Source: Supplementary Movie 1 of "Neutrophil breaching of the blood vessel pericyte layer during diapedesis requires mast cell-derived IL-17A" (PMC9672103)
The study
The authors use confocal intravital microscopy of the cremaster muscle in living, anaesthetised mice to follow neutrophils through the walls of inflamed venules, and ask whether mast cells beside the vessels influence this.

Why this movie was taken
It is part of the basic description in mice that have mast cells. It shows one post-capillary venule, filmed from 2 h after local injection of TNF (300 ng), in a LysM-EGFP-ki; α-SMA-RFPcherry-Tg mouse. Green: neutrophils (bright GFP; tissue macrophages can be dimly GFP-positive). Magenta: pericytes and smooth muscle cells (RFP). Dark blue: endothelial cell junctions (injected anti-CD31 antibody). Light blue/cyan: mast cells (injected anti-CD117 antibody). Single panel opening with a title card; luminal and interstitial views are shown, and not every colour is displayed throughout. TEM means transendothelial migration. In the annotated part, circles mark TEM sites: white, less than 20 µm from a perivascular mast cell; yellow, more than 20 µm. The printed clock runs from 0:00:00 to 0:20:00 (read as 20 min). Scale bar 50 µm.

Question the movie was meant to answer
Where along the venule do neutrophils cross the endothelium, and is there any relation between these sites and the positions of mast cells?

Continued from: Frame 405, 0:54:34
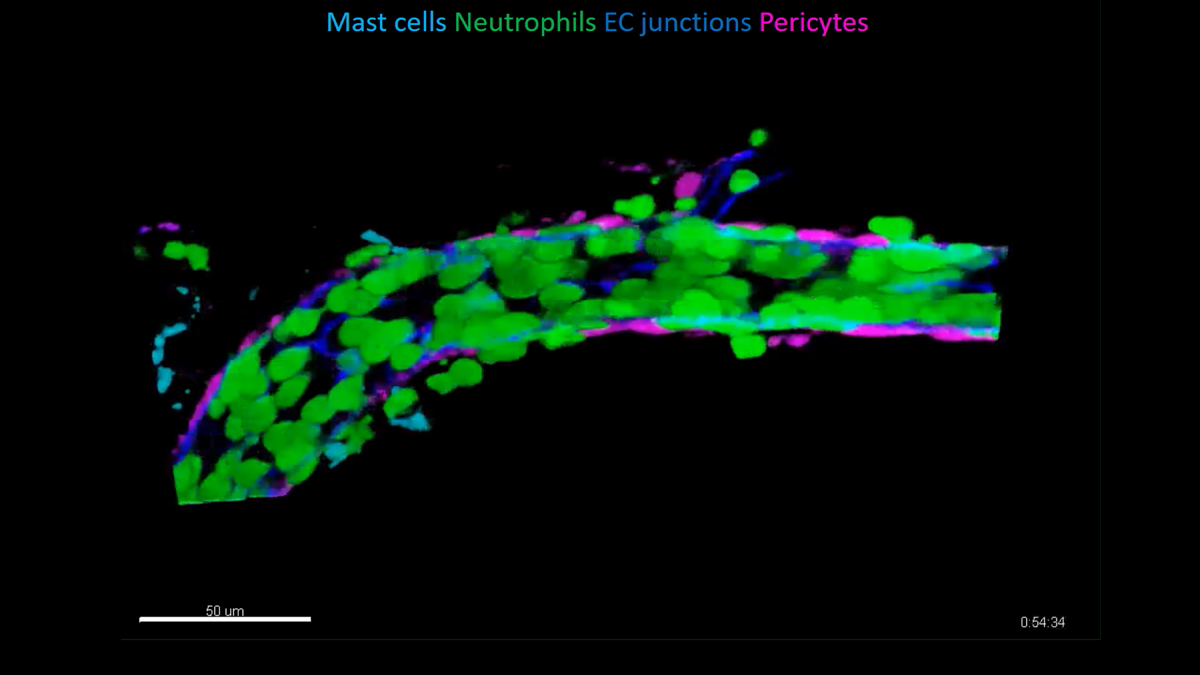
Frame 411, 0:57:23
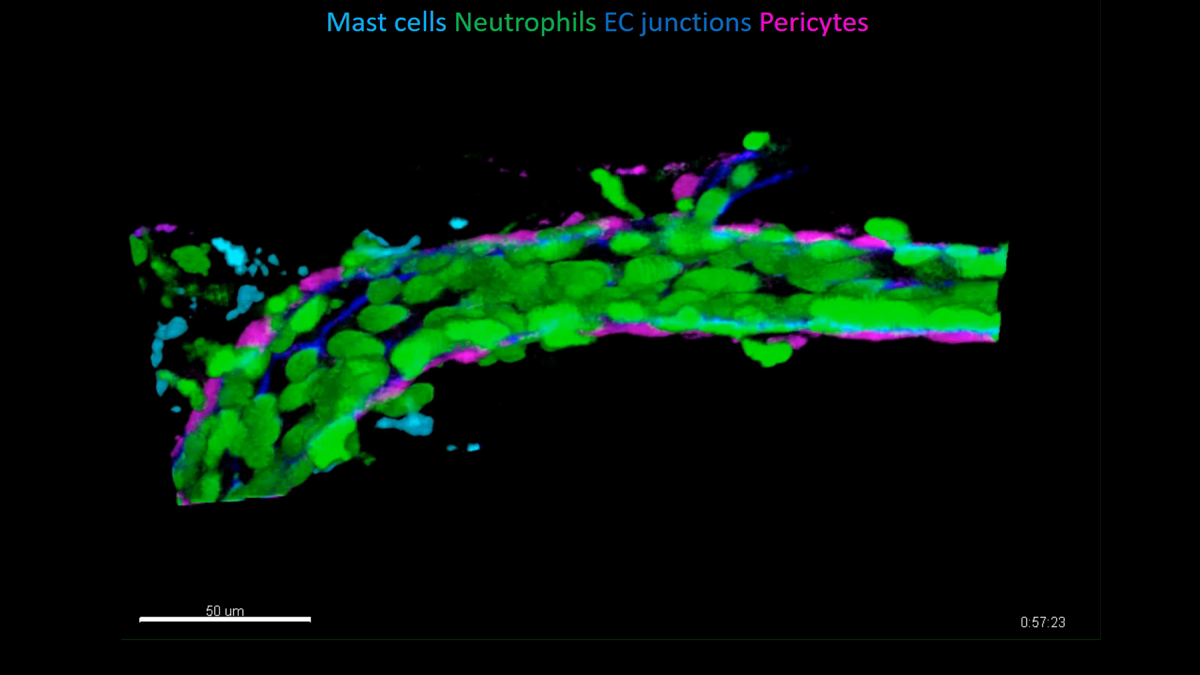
The outer-bend outlet is still in use: neutrophils again occupy the break in the pericyte sleeve, with one or two more cells strung toward the nearby mast cells. Those mast cells and the stronger pericyte signal return together, supporting a depth shift, rather than degranulation or closure, as the cause of the earlier loss. The view is static until after 56.5 min, then changes in one step, so crawling speeds and the order of exits cannot be read here.

Before the side branch, a neutrophil that had settled against the wall, probably the same cell, is now stretched into the tissue over 40 µm from the nearest labelled mast cell, consistent with renewed departure. On the lower straight side, the exited neutrophil spreads along the pericytes instead of leaving. At the inner bend, the neutrophil that had been stretching along the wall is no longer separate; the long-standing cell beside the mast cell now has a second body overlapping it, probably that neutrophil. Lower down, a large neutrophil covers much of the wall-hugging mast cell and the ragged cell, though this may be overlap in projection. Exit thus continues both near and far from mast cells, while neutrophils still crowd the lumen and refill the branch mouth.

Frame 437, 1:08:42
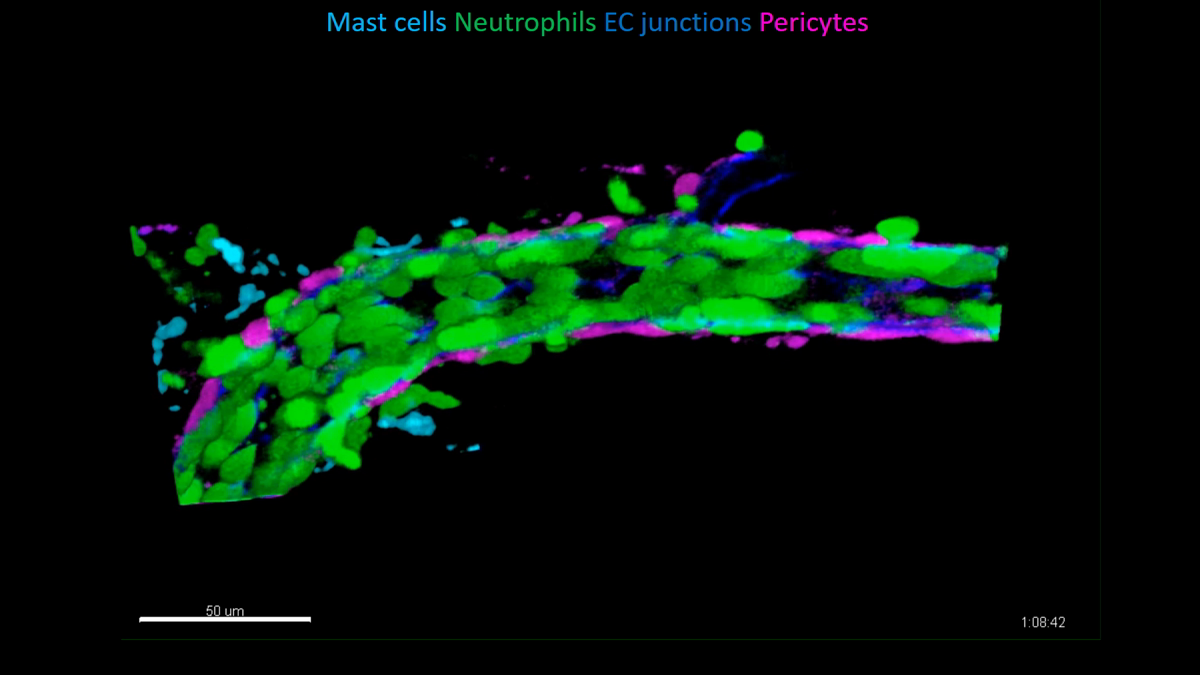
Neutrophils at the inner bend push out beside mast cells without getting free. The large neutrophil overlapping the wall-hugging mast cell puts out a foot by about 61 min. By 63 min it has a rounded front on a narrower neck, and it is still attached at 68 min. That shape probably reflects a tight gap in the basement membrane or pericyte layer, with the rear of the cell the slow part to free. A dimmer, ragged body shows along its flank; it may be the ragged cell already outside the wall here for half an hour, so the two cannot be cleanly separated.

Next to it, the overlapping pair by the other mast cell forms a pointed front from about 61 min, which lengthens past the mast cell rather than onto it, so the mast cell is not an obvious destination. This is either a process of the long-standing cell or the second neutrophil lying alongside.

On the straight stretch, the neutrophil spread along the lower pericytes shrinks away over several minutes, probably by leaving the imaged volume, while the lobed cell opposite stays attached. The neutrophil before the side branch retracts, then stands clear of the wall. The branch lumen largely empties, and neutrophils thin at the far end by 68 min, yet the main vessel stays well supplied.

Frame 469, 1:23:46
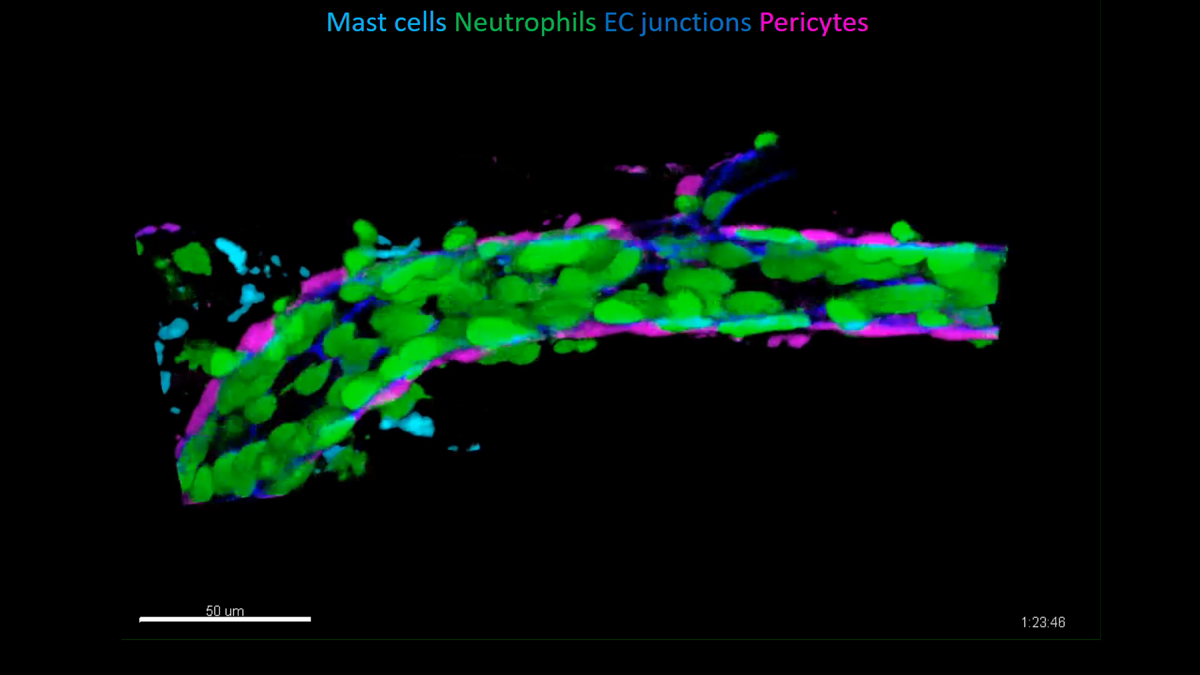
A ragged cell replaces the necked neutrophil beside the wall-hugging mast cell, though which cell it is stays uncertain. At the inner bend, the large neutrophil's smooth foot shrinks from about 74 min, and by 78-82 min only a ragged, dimmer cell remains outside the wall there. The necked cell may have freed its rear nearly 20 min after its foot appeared and switched to amoeboid probing. Alternatively it drew back, uncovering the ragged cell that had been outside the wall since about 38 min. Slow rear release is therefore plausible here, not shown. Beside the other mast cell, the long projection is withdrawn within about a minute, near 1:22.

On the outer side of the bend, a bulge beside a mast cell develops a rounded head on a neck by 78 min, another enlarges near the small mast cell, and a ragged cell lies beyond the reused pericyte break.

Far from mast cells, neutrophils mostly stay flattened against the straight wall, so fresh protrusions now favour the bend. In the side branch, a neutrophil moves about 18 µm toward the venule in under 6 min, a crawling speed rather than free flow. The cell outside the wall before the branch fades away, probably out of the volume.

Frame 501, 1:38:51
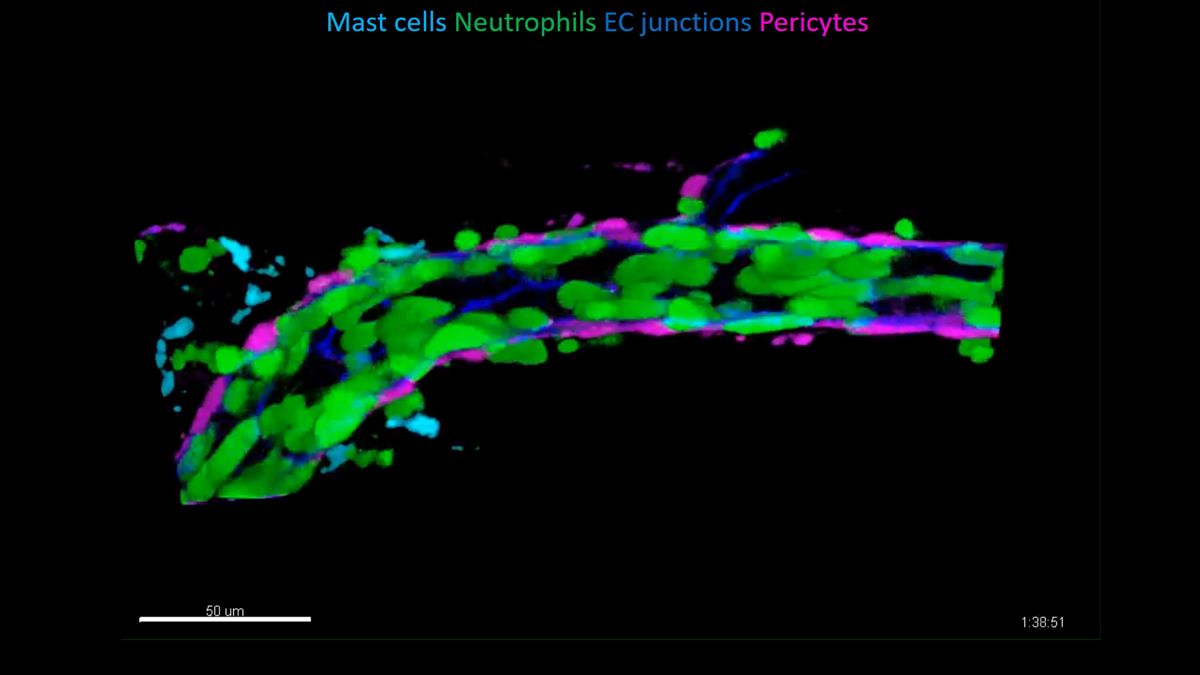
Neutrophils protrude from the wall at both ends of the mast-cell gradient. At the far end of the lower straight side, a slight bulge pushes out from about 1:27, is a lobed cell beyond the pericytes by 1:31, roughly 150 µm from the nearest labelled mast cell, and then changes little and stays attached to 1:38. Quick protrusion followed by a long hold fits a cell whose rear is retained at the outer wall.

At the inner bend, the ragged cell lingers until about 1:33, then stretches away from the vessel past the mast cell, so that mast cell is not its endpoint. The long-standing cell between pericyte and the other mast cell keeps its contour rounded and stays in place. On the outer side, the necked head shrinks step by step from 1:33 and is gone by 1:36 while the mast cell beside it stays in view, so retraction toward the wall is more likely than a change of depth.

The side-branch neutrophil reaches the mouth and is then lost among the venule's cells, consistent with crawling in. Luminal neutrophils remain plentiful over continuous CD31 junctions.

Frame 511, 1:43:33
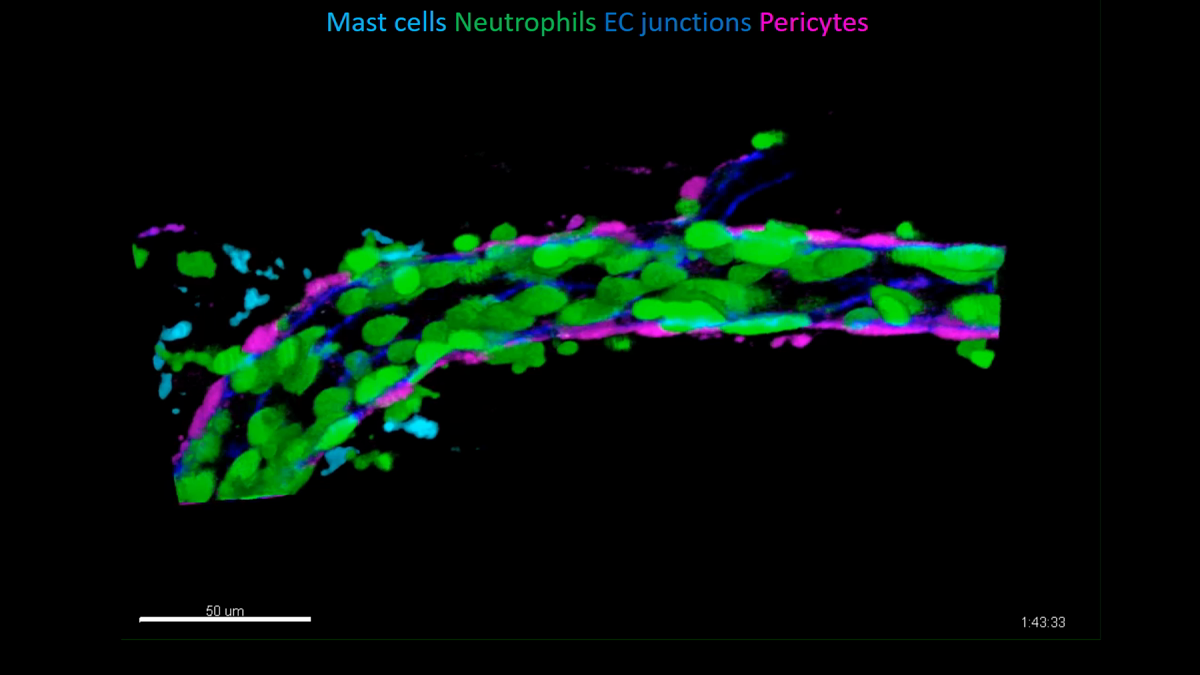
Cells at the outer wall are probing for a way out at several points, near and far from mast cells, but none clearly breaks free. On the outer side of the bend, the rounded head withdrawn earlier is pushed out again beside its mast cell at about 1:42 and is gone a minute later. About 30 µm from the nearest mast cell, a neutrophil flattened under the start of the straight stretch becomes lobed and sends out a small foot. The far-end cell, roughly 150 µm away, rounds its front on a narrower base but stays attached. Similar stalling at all these distances points to the pericyte and basement-membrane layer, not mast-cell proximity, as the hold-up; repeated extension and withdrawal suggests actin-driven fronts testing the tissue while the rear remains held.

At the inner bend, the long-standing cell between pericyte and mast cell pushes out a thin process at about 1:42, past the mast cell rather than onto it. It already lies outside the pericytes, so its staying put says nothing about exit and would suit a resident macrophage as well as a neutrophil.

Luminal neutrophils, by contrast, rearrange too much from minute to minute to follow individually. The ragged cell has gone no farther, so its earlier stretch was not sustained departure.

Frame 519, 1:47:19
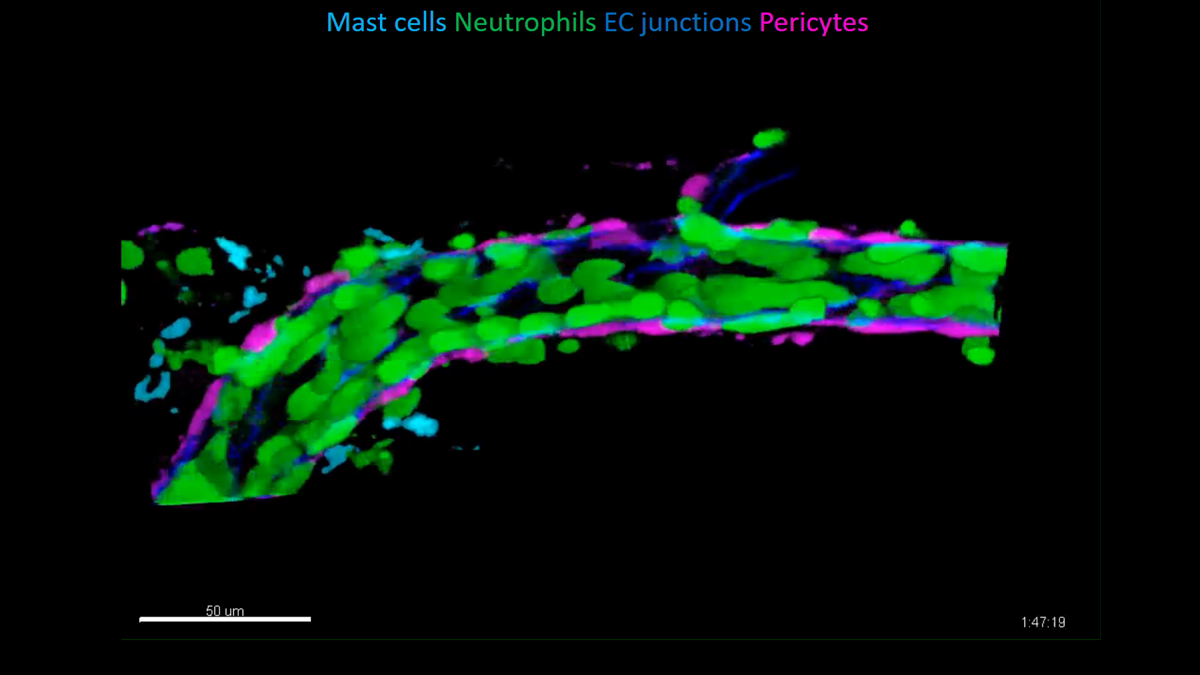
Neutrophils at the outer wall pull back from their attempts to leave, and none gets away in these four minutes. About 30 µm from the nearest mast cell, the neutrophil under the start of the straight stretch loses its foot and flattens again along the pericytes. On the opposite edge, a bulge shrinks step by step and is gone by 1:47. The far-end cell rounds up but remains attached. Protrusion is thus quick and reversible at these distances, while freeing the cell body is slow; probably actin-driven fronts collapse when they gain too little grip or guidance.

At the inner bend, the long-standing cell between pericyte and mast cell has largely withdrawn its process by 1:44:30 and then stays rounded, still in the place it has held since the start. The ragged cell keeps reshaping in place. The ring-shaped mast cell outline and the neutrophil beyond the outer bend are not new arrivals, since the imaged area extends there from 1:45. Luminal neutrophils still reshuffle over continuous CD31 junctions.

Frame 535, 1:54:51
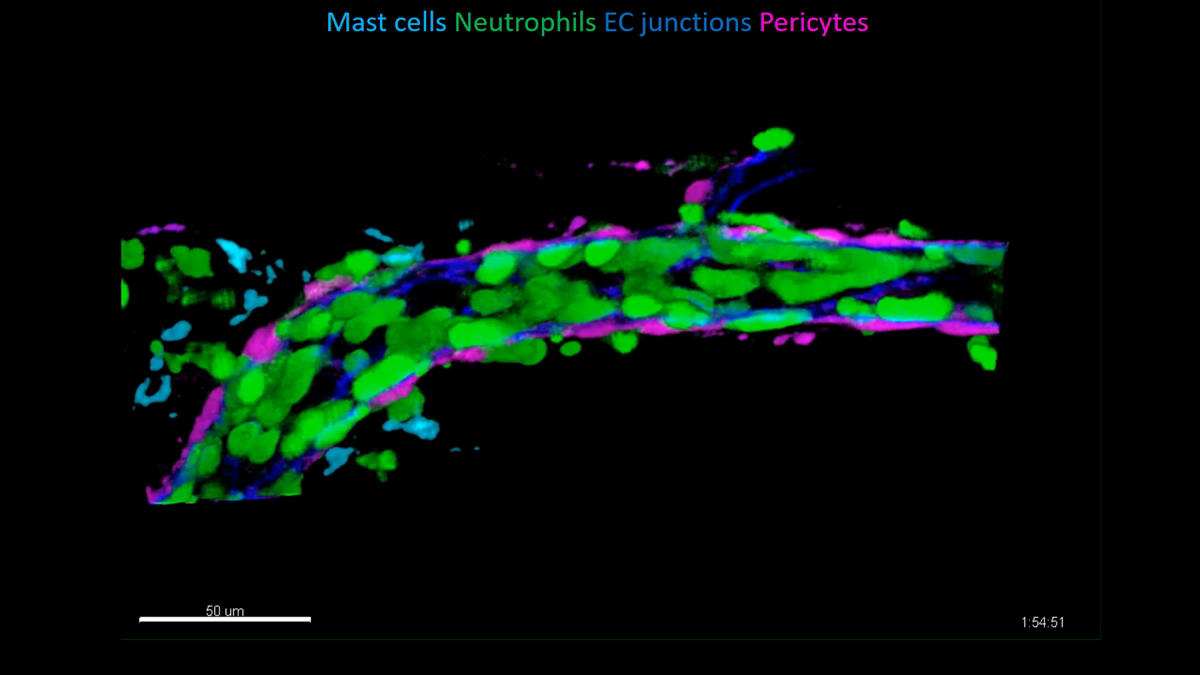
Neutrophils keep working at the outer wall, but none clearly travels into the tissue, so late release remains the hold-up. At the outer bend, one beside the mast cells spreads from a rounded body along the outside of the pericytes by about 1:51 and stays spread. Far from mast cells, a bulge under the straight stretch, a little over 50 µm from the nearest one, enlarges, and the far-end cell lengthens outward without moving away. Just past the side branch, an elongated neutrophil lies along or beyond the pericytes by 1:54. It may have come from the branch mouth, but projection leaves its layer uncertain.

At the inner bend, the long-standing cell stays rounded and the ragged cell beside it becomes more compact in place. Both are already outside the pericytes, so they may simply lack a steady guidance cue, or the former may be a resident macrophage.

Luminal neutrophils reshuffle, baring more CD31 network by the end, whereas one at the distal end of the side branch hardly moves, as expected of firm adhesion.

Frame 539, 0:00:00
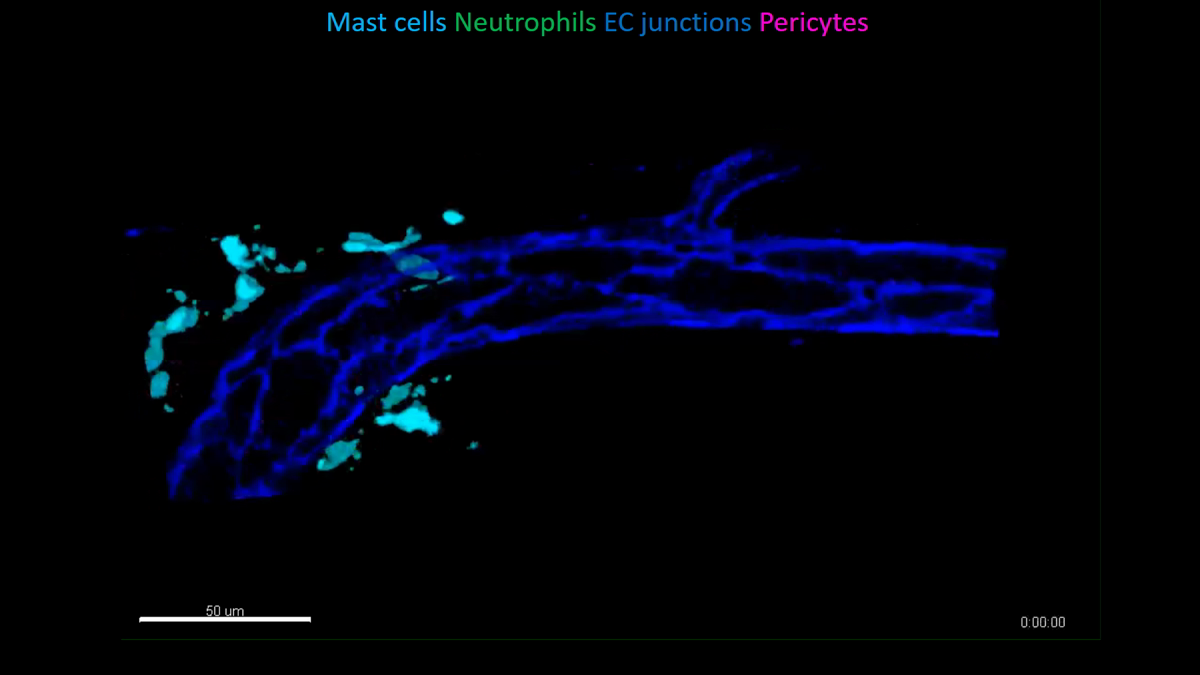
The venule is back at the start of the recording, so the absence of neutrophils and pericytes reflects their channels being hidden, not clearance. In the last minute before the restart, luminal neutrophils reshuffle, but the attached far-end cell goes nowhere, so late release was still the hold-up there; the two GFP-positive cells already outside the inner bend also stay put.

With the lumen uncovered, the endothelium shows why it can answer what the outer-wall exits could not. Its cells are elongated along the vessel, some around 50 µm long, joined by continuous CD31 borders that meet at multicellular corners. In other TNF-inflamed cremaster venules, about 96% of neutrophil crossings use such borders (PMC6303217), and the network offers them along the straight stretch as well as the bend. Mast cells, by contrast, flank only the bend and its approach: roughly a third to two-fifths of the wall's projected area lies within 20 µm of one. They hold roughly the same places nearly two hours later, so they are stable reference points. Their thinner CD117 outlines by then could reflect label loss or depth, and do not demonstrate degranulation.

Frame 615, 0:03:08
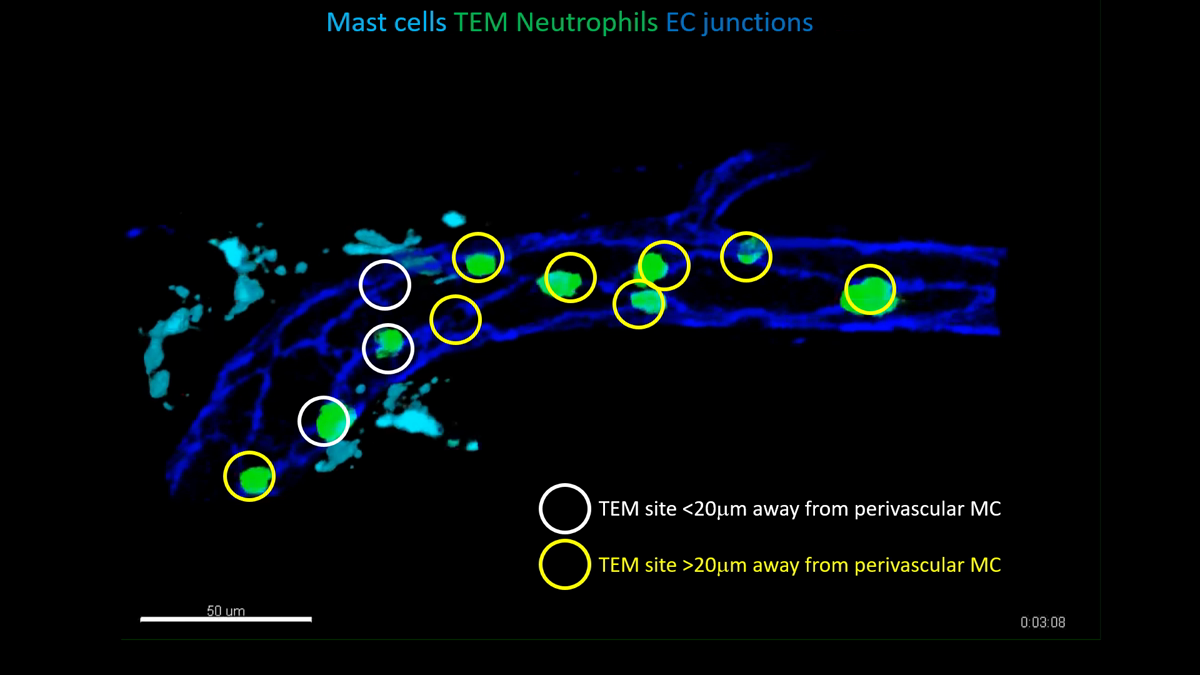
Neutrophils cross the endothelium along most of this venule, not just beside mast cells. The authors mark eleven TEM sites: three within 20 µm of a perivascular mast cell and eight farther away, most of them along the straight stretch. Nine hold a neutrophil by 1 min. The other luminal neutrophils are now hidden, so their sudden absence is not clearance, and the two empty sites probably mark crossings still to come.

By 3 min the crossing cells differ. One on the straight stretch enlarges and shifts a few micrometres toward the bend, and the farthest one spreads. At the inner bend, one becomes ragged and another moves toward the wall beside a mast cell. These changes fit bodies pushing through, or starting to crawl outside the endothelium.

The sites lie on or near continuous CD31 borders, probably exit routes. None marks the lower outer bend, despite its reused pericyte gap, supporting separate endothelial and pericyte exits. Since mast cells flank less of the vessel, three against eight alone does not show avoidance.

